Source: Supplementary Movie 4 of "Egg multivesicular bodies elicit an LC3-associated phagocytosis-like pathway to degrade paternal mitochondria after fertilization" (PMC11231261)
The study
The authors use live and fixed imaging of early fertilized Drosophila melanogaster eggs to study what happens to the sperm's mitochondrion after fertilization. The sperm tail (flagellum), about 1.8 mm long, contains one long mitochondrion and an axoneme, and enters the egg still coated by its own plasma membrane.

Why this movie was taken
To follow the sperm plasma membrane together with Rubicon, a protein of a PI3-kinase complex used in LC3-associated phagocytosis. The mother's germline expresses Rubicon-tdTomato (magenta); the father's sperm carry CD8-Venus, a plasma membrane marker (green). No knockdown is described for this egg. It is a spinning-disc confocal time-lapse of the anterior region of a live egg, collected 0-15 min after laying. Upper left: sperm plasma membrane; lower left: Rubicon; right: merge. A dashed cyan outline surrounds the imaged field. Yolk autofluoresces. The clock (h:min:s) runs from 0:00:00 to 0:43:33; the paper gives times as after egg laying. Scale bar 3 µm.

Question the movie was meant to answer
How do the sperm plasma membrane and Rubicon signals behave over time in the egg, and where are they relative to each other?

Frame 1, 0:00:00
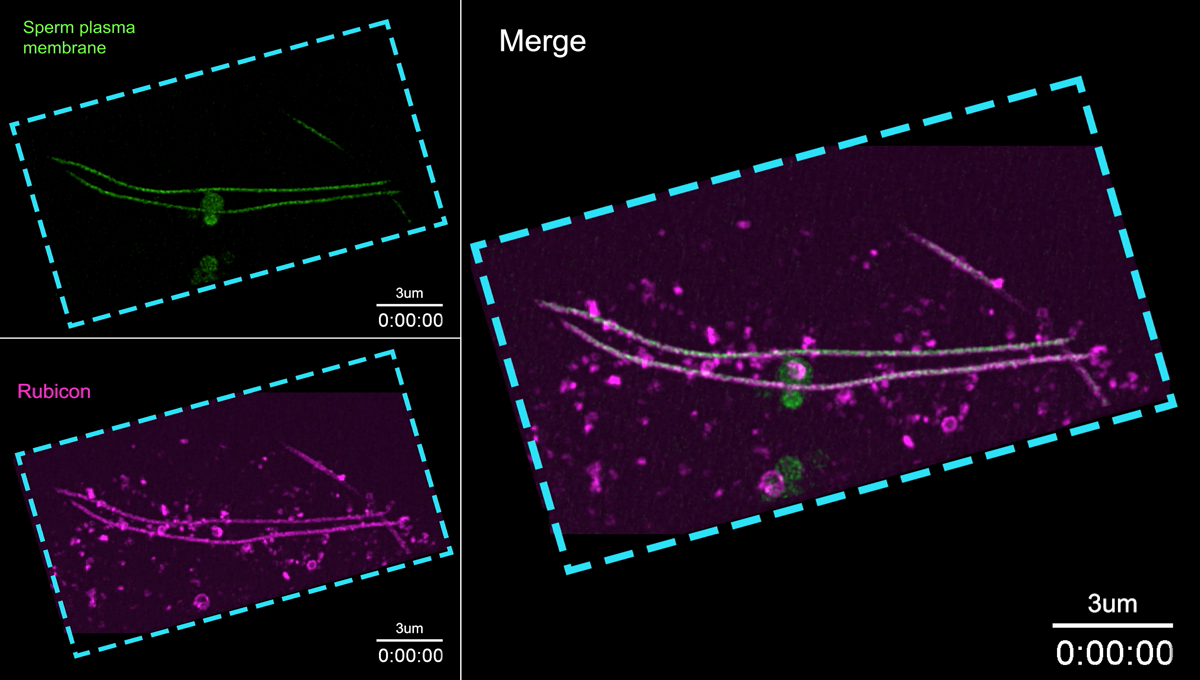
A newly fertilised fly egg has taken in a whole sperm, and its cytoplasm must now deal with a giant tail still wrapped in paternal plasma membrane, with the axoneme and single long mitochondrion inside. Earlier work showed that maternal vesicles, including multivesicular bodies, engage the flagellum and help destroy its mitochondrion by a route resembling LC3-associated phagocytosis. In that pathway, Rubicon supports a Vps34 PI3-kinase complex that makes PI3P on the target's enclosing membrane, leading to LC3 attachment. Paternal CD8-Venus reports the sperm's membrane and maternal Rubicon-tdTomato the egg's machinery, so the movie can test whether Rubicon sits on that membrane and what becomes of both.

The egg has already recognised the tail: Rubicon runs along both long stretches and the shorter oblique segments, overlapping CD8-Venus. Recruitment therefore preceded this frame. The stretches are probably folds of one coiled flagellum. The sperm membrane still looks largely continuous, so extensive breakdown is not evident here. Rubicon also marks many cytoplasmic puncta and small rings, some touching the flagellum; the rings are probably endosomal vesicles. The round bodies in the Venus channel are most likely autofluorescent yolk. At this resolution, Rubicon could lie on the sperm membrane or on egg membrane pressed against it.

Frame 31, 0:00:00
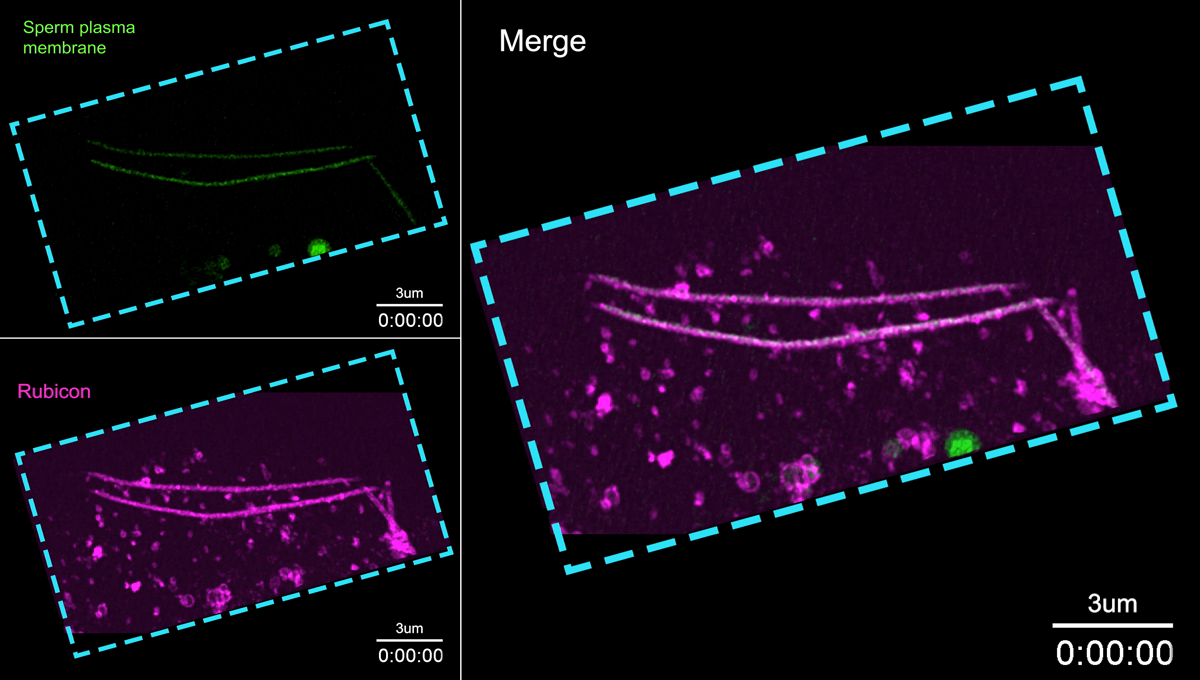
The egg's Rubicon still follows the sperm membrane along both long stretches and now looks heavier on each, while CD8-Venus falls unequally: the upper stretch keeps a little under half of its starting signal and the lower one about nine tenths. Both remain continuous, so the membrane is not visibly fragmented.

The most striking feature is a dense Rubicon mass with little matching Venus, where the oblique segment meets a second, mainly Rubicon-marked strand. This could be maternal vesicles gathering on a bend of the flagellum, or a cluster already present at another depth.

The picture changes one frame before the clock does and stays on screen under 0:02:43, so 2 min 43 s have passed and the time given for each picture here is the one it keeps. The tail's course, the surrounding vesicles and the yolk have shifted, and free Rubicon vesicles also look brighter, so a change of depth could explain part of the Rubicon gain. It explains the Venus loss less well, because two neighbouring stretches lose such different amounts. Some Rubicon rings enclose or abut faint Venus-channel signal, but nearby yolk autofluorescence means this is not evidence that they contain sperm membrane.

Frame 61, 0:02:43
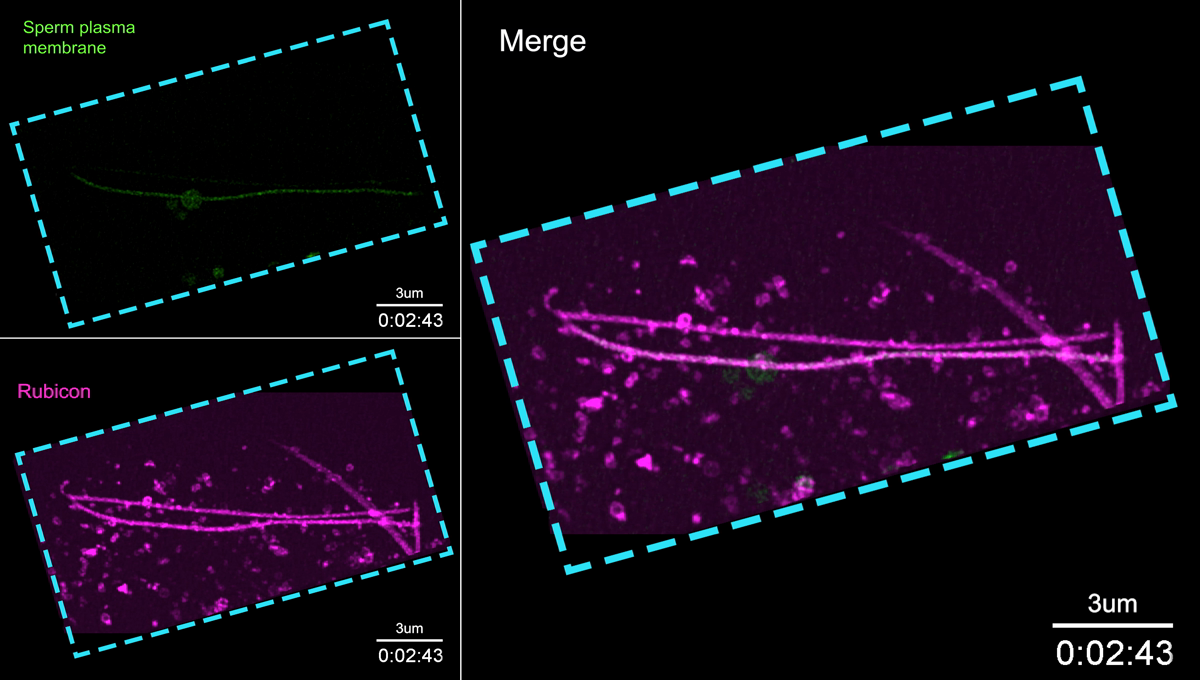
The egg strengthens its Rubicon coat on the flagellum while the paternal membrane signal drops unevenly. At this time point, 0:05:26, the upper long stretch keeps only about a sixth of its starting CD8-Venus, as a thin trace, and the lower stretch about half. Rubicon on both is roughly one and a half times what it was at the start, although free Rubicon rings are no brighter than then, so Rubicon is probably accumulating on the tail itself. A broad, dimmer oblique strand now crossing them, probably another fold of the tail, has Rubicon but no measurable Venus. Defocus or uniform bleaching fits poorly with such different ratios in neighbouring stretches, although the tail has shifted enough that their identities are not certain.

Rubicon therefore does not seem to need much CD8-Venus to stay on the tail. It may sit on egg-derived membrane wrapped around the flagellum while the sperm membrane inside is dismantled, but Venus degradation or acid quenching could look the same.

The dense Rubicon mass has given way to two converging strands, so it was probably a transient cluster or a bend seen at that depth. Rubicon rings and puncta still touch the tail, but no fusion is resolved.

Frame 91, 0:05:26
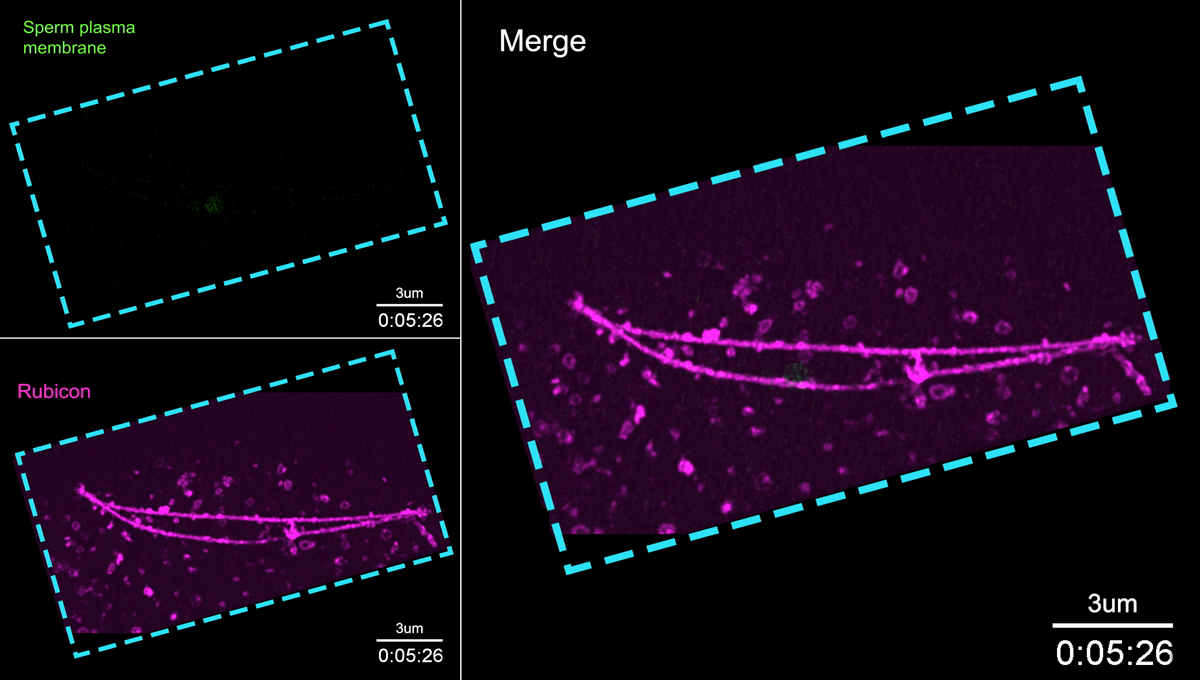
The lower stretch of flagellum has now followed the upper one: between 0:05:26 and 0:08:08 its CD8-Venus falls from about half to about a twentieth of the starting signal, and the upper stretch is down to a few per cent, while the egg's Rubicon coat stays sharp and nearly continuous on both. With Rubicon in focus there, defocus is an unlikely cause. The nearby yolk body has dimmed too, so bleaching or depth may contribute, but it remains visible where the tail's Venus almost vanishes. The staggered loss supports dismantling of the paternal membrane segment by segment, although acid quenching of Venus inside a sealed compartment remains possible. Sperm membrane breakdown soon after entry is known in this fly, and sperm lacking the ferlin Misfire keep their membrane marker for at least 20 min [PMC1853072], so the sperm's own machinery may start the loss rather than the Rubicon coat.

Rubicon outlasts most of the sperm membrane marker, which strengthens the idea that it is held on egg-derived membrane around the tail. The coat is studded with Rubicon beads, and a dense cluster now sits on the lower stretch and reaches toward the upper one, beside a fainter section of coat. Maternal vesicles are probably docking or clustering there, but fusion is unresolved. The fainter section could be local thinning or the tail dipping out of focus. Most of the oblique strand has left view, probably by moving in depth.

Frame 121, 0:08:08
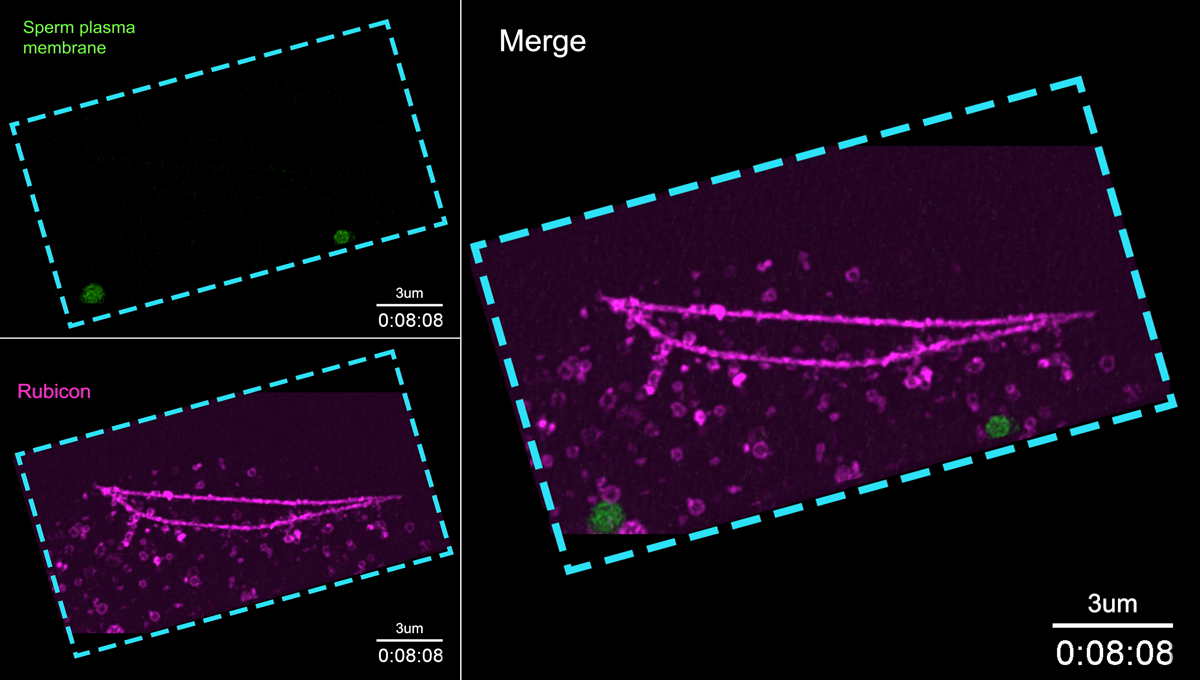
At 0:10:51 the egg holds a flagellum on which CD8-Venus has fallen to a trace, one or two per cent of its starting level and visible only by averaging along each stretch, yet its Rubicon coat remains sharp and continuous. Free Rubicon rings of similar brightness show no such signal, so the trace is not spill-over from Rubicon; it may be the last paternal membrane or weak autofluorescence of the tail. The upper stretch has kept Rubicon for over five minutes since most of its Venus went, so the coat is a lasting state rather than a brief pulse tied to marker loss. Yolk bodies newly in view are clearly visible in the Venus channel, so detection has not failed; however, autofluorescence is no control for Venus bleaching, and acid quenching also remains possible.

The faint section of the lower stretch is not evident now, so it was probably a dip in depth or a temporary thinning rather than the start of coat breakdown. The dense cluster beside it is gone; a looser group of Rubicon rings lies near the lower stretch, perhaps its remnant. Another short chain of rings and puncta hangs from this stretch near its convergence with the upper one. Maternal vesicles are probably still docking and leaving, but neither fusion nor budding is resolved.

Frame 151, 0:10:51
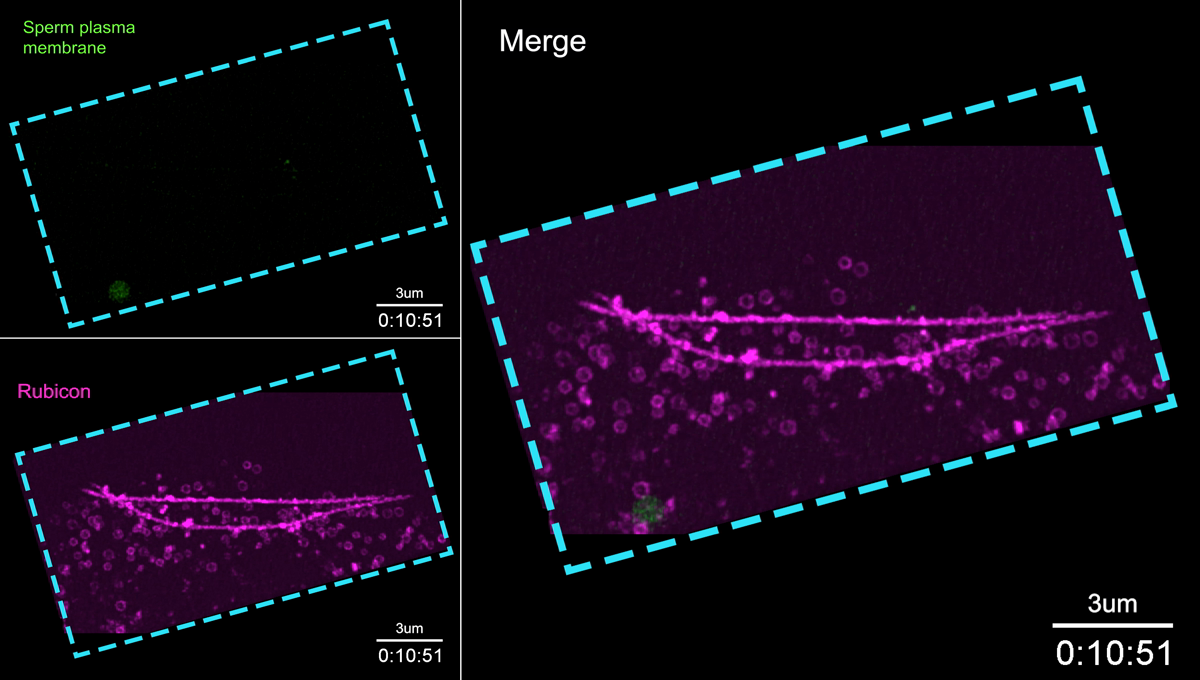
The egg is now crowding more Rubicon-bearing vesicles around a flagellum that keeps its coat. Small rings, often with hollow centres, are about half again as dense beside and between the two long stretches at 0:13:34 as at 0:10:51, while those farther away are no denser, and several touch the coat. Maternal endosomal vesicles are probably gathering at the tail, although a slightly different depth, with shifted yolk, could also bring more into view.

The short side chain is gone, so it was probably a temporary string of vesicles or a structure that left the plane. Compact clusters now sit at two places on the lower stretch, consistent with vesicle docking that keeps changing site, but fusion is unresolved.

CD8-Venus has not returned along either stretch beyond the faint trace. A few tiny specks in its channel lie close to the upper stretch; they could be sperm-membrane remnants or autofluorescent granules. The two strands now separate again beyond their convergence, suggesting that folds of the tail cross or lie side by side there rather than join.

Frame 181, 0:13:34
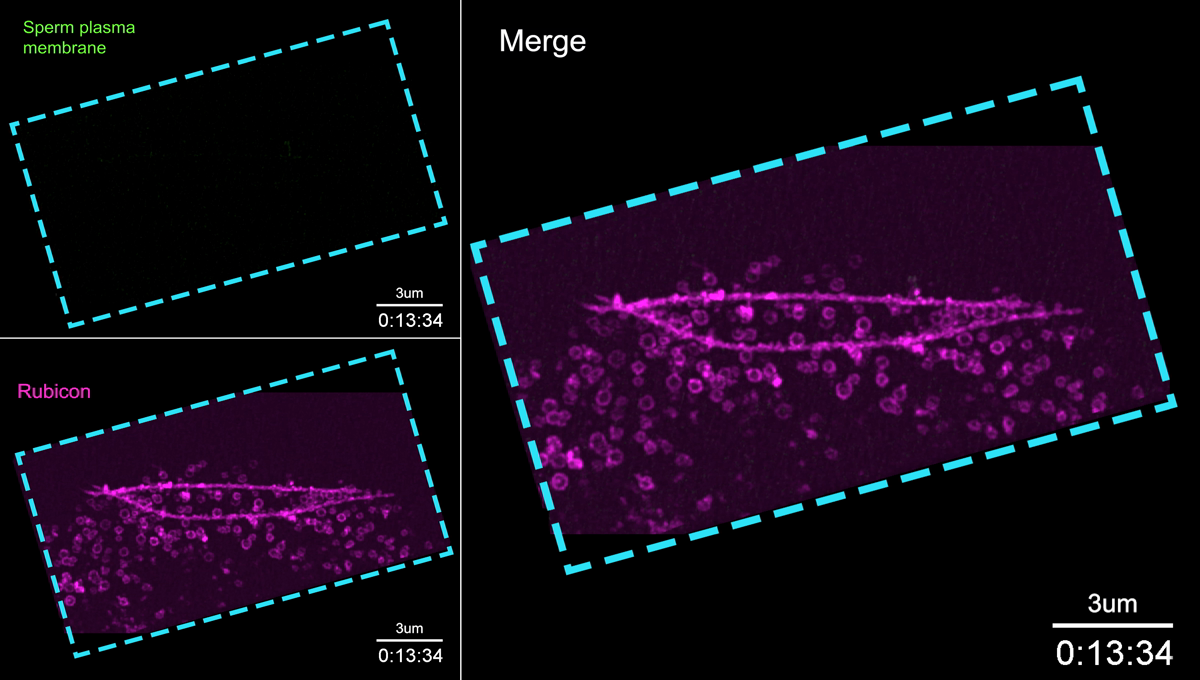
The egg's Rubicon-positive compartments continue to crowd the tail: by 0:16:16 rings are about twice as dense within a few ring-widths of the two long stretches as farther away, especially where the stretches converge again. Their clear rims fit Rubicon on the limiting membrane of maternal endosomes or multivesicular bodies. Gathering by transport is plausible, but the yolk body has left view and the strands have bowed farther apart, so a change of depth may account for part of the increase. In a wider view of another egg from this study, Rubicon vesicles also clear from the egg core while the flanks stay full over the first 15 min or so, so some of the crowding may be an egg-wide rearrangement rather than recruitment to the tail.

The coat remains continuous on both stretches but is slightly dimmer, more so on the lower one. This could be early loss of Rubicon or focus; the free rings have not dimmed, which argues against bleaching and strong defocus. One compact cluster on the lower stretch has disappeared while the other persists in looser form, so these clusters differ in how long they last.

CD8-Venus persists only as the faint averaged trace along the upper stretch, and the specks nearby have almost faded. Without yolk in view, that fading says little about membrane breakdown.

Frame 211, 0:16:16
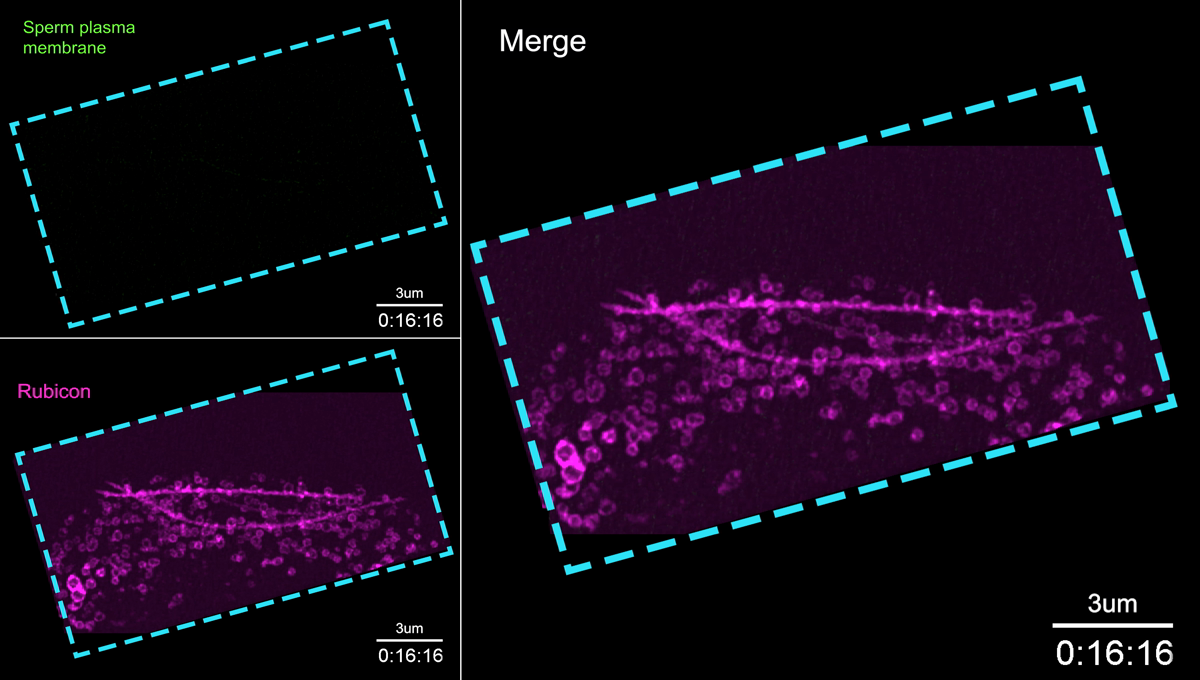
The egg's Rubicon compartments stay packed around the flagellum at about the density of 0:16:16: at 0:18:59 rings crowd both sides of the lower stretch and are densest where it converges with the upper one. Fewer lie in the cytoplasm farther below, so vesicles may be concentrated at the tail, though a depth change could also redistribute what is seen.

The two stretches now differ. The upper coat stays sharp and strong, while the lower one is fainter and harder to separate from the rings against it. Sharp rings nearby argue against simple defocus, so the lower coat may be losing Rubicon or breaking up into vesicles, but a slight tilt of the strand would look similar.

A faint third strand now runs between them, and it carries a weak but traceable line of CD8-Venus, stronger than the trace on the upper stretch although its Rubicon is dimmer. It is therefore probably another fold of the same tail entering the plane, one that has kept a little more paternal membrane, rather than a new row of vesicles.

Far from the tail, a few larger, brighter rings sit near an earlier bright cluster. They may be enlarged endosomes, but no fusion is seen, and they show no Venus that would link them to sperm membrane.

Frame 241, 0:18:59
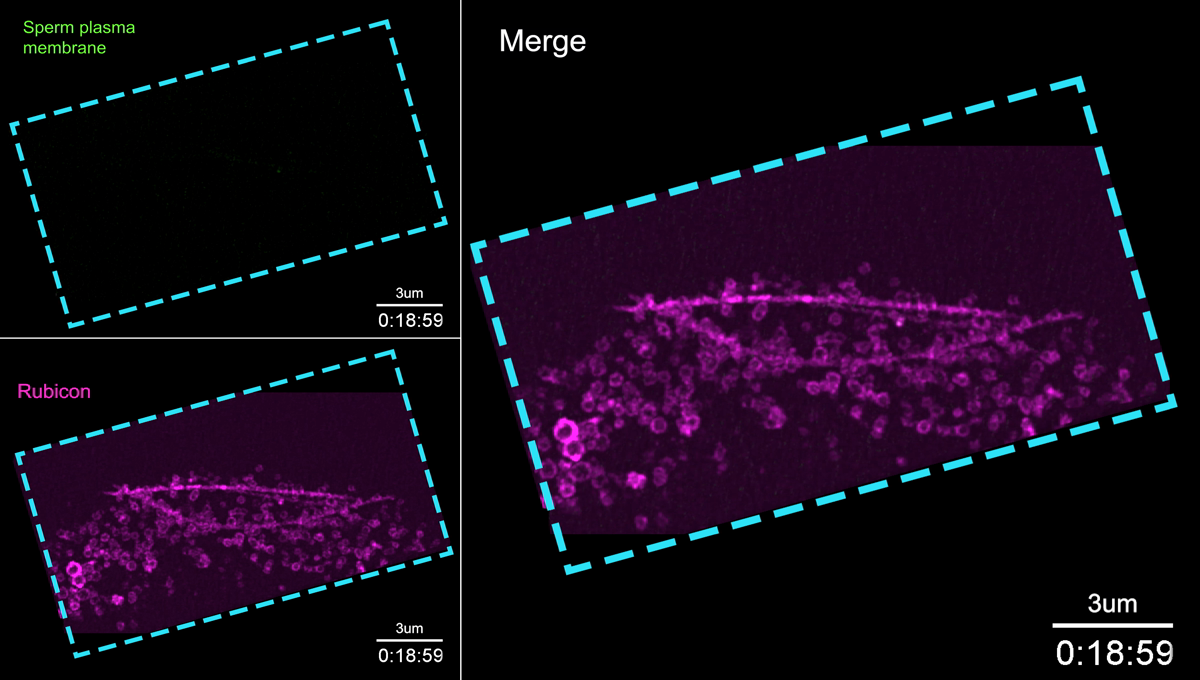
The egg's Rubicon is becoming unequal along the flagellum. At 0:21:42 the lower stretch has lost most of its continuous coat and is now traced by a blurred band of rings, while the upper stretch stays sharp and bright. This extends the fading seen at 0:18:59 and fits a coat that is breaking up, or releasing Rubicon, one segment at a time. However, that strand may also be sinking out of the plane and being masked by rings, and no coat is seen turning into vesicles.

Rubicon compartments have also spread into the cytoplasm below the tail, which weakens the idea that they were steadily concentrating at it. The large rings persist, so they are fairly stable endosomal structures, and a small rosette of rings now sits near them, perhaps clustering before fusion.

The third strand lies closer to the upper stretch and still carries a weak line of CD8-Venus, so this fold has not yet lost all its marker. Near it, one bright Rubicon spot coincides with a tiny Venus-channel speck, possibly a sperm-membrane remnant in an egg vesicle, but an autofluorescent granule is equally plausible.

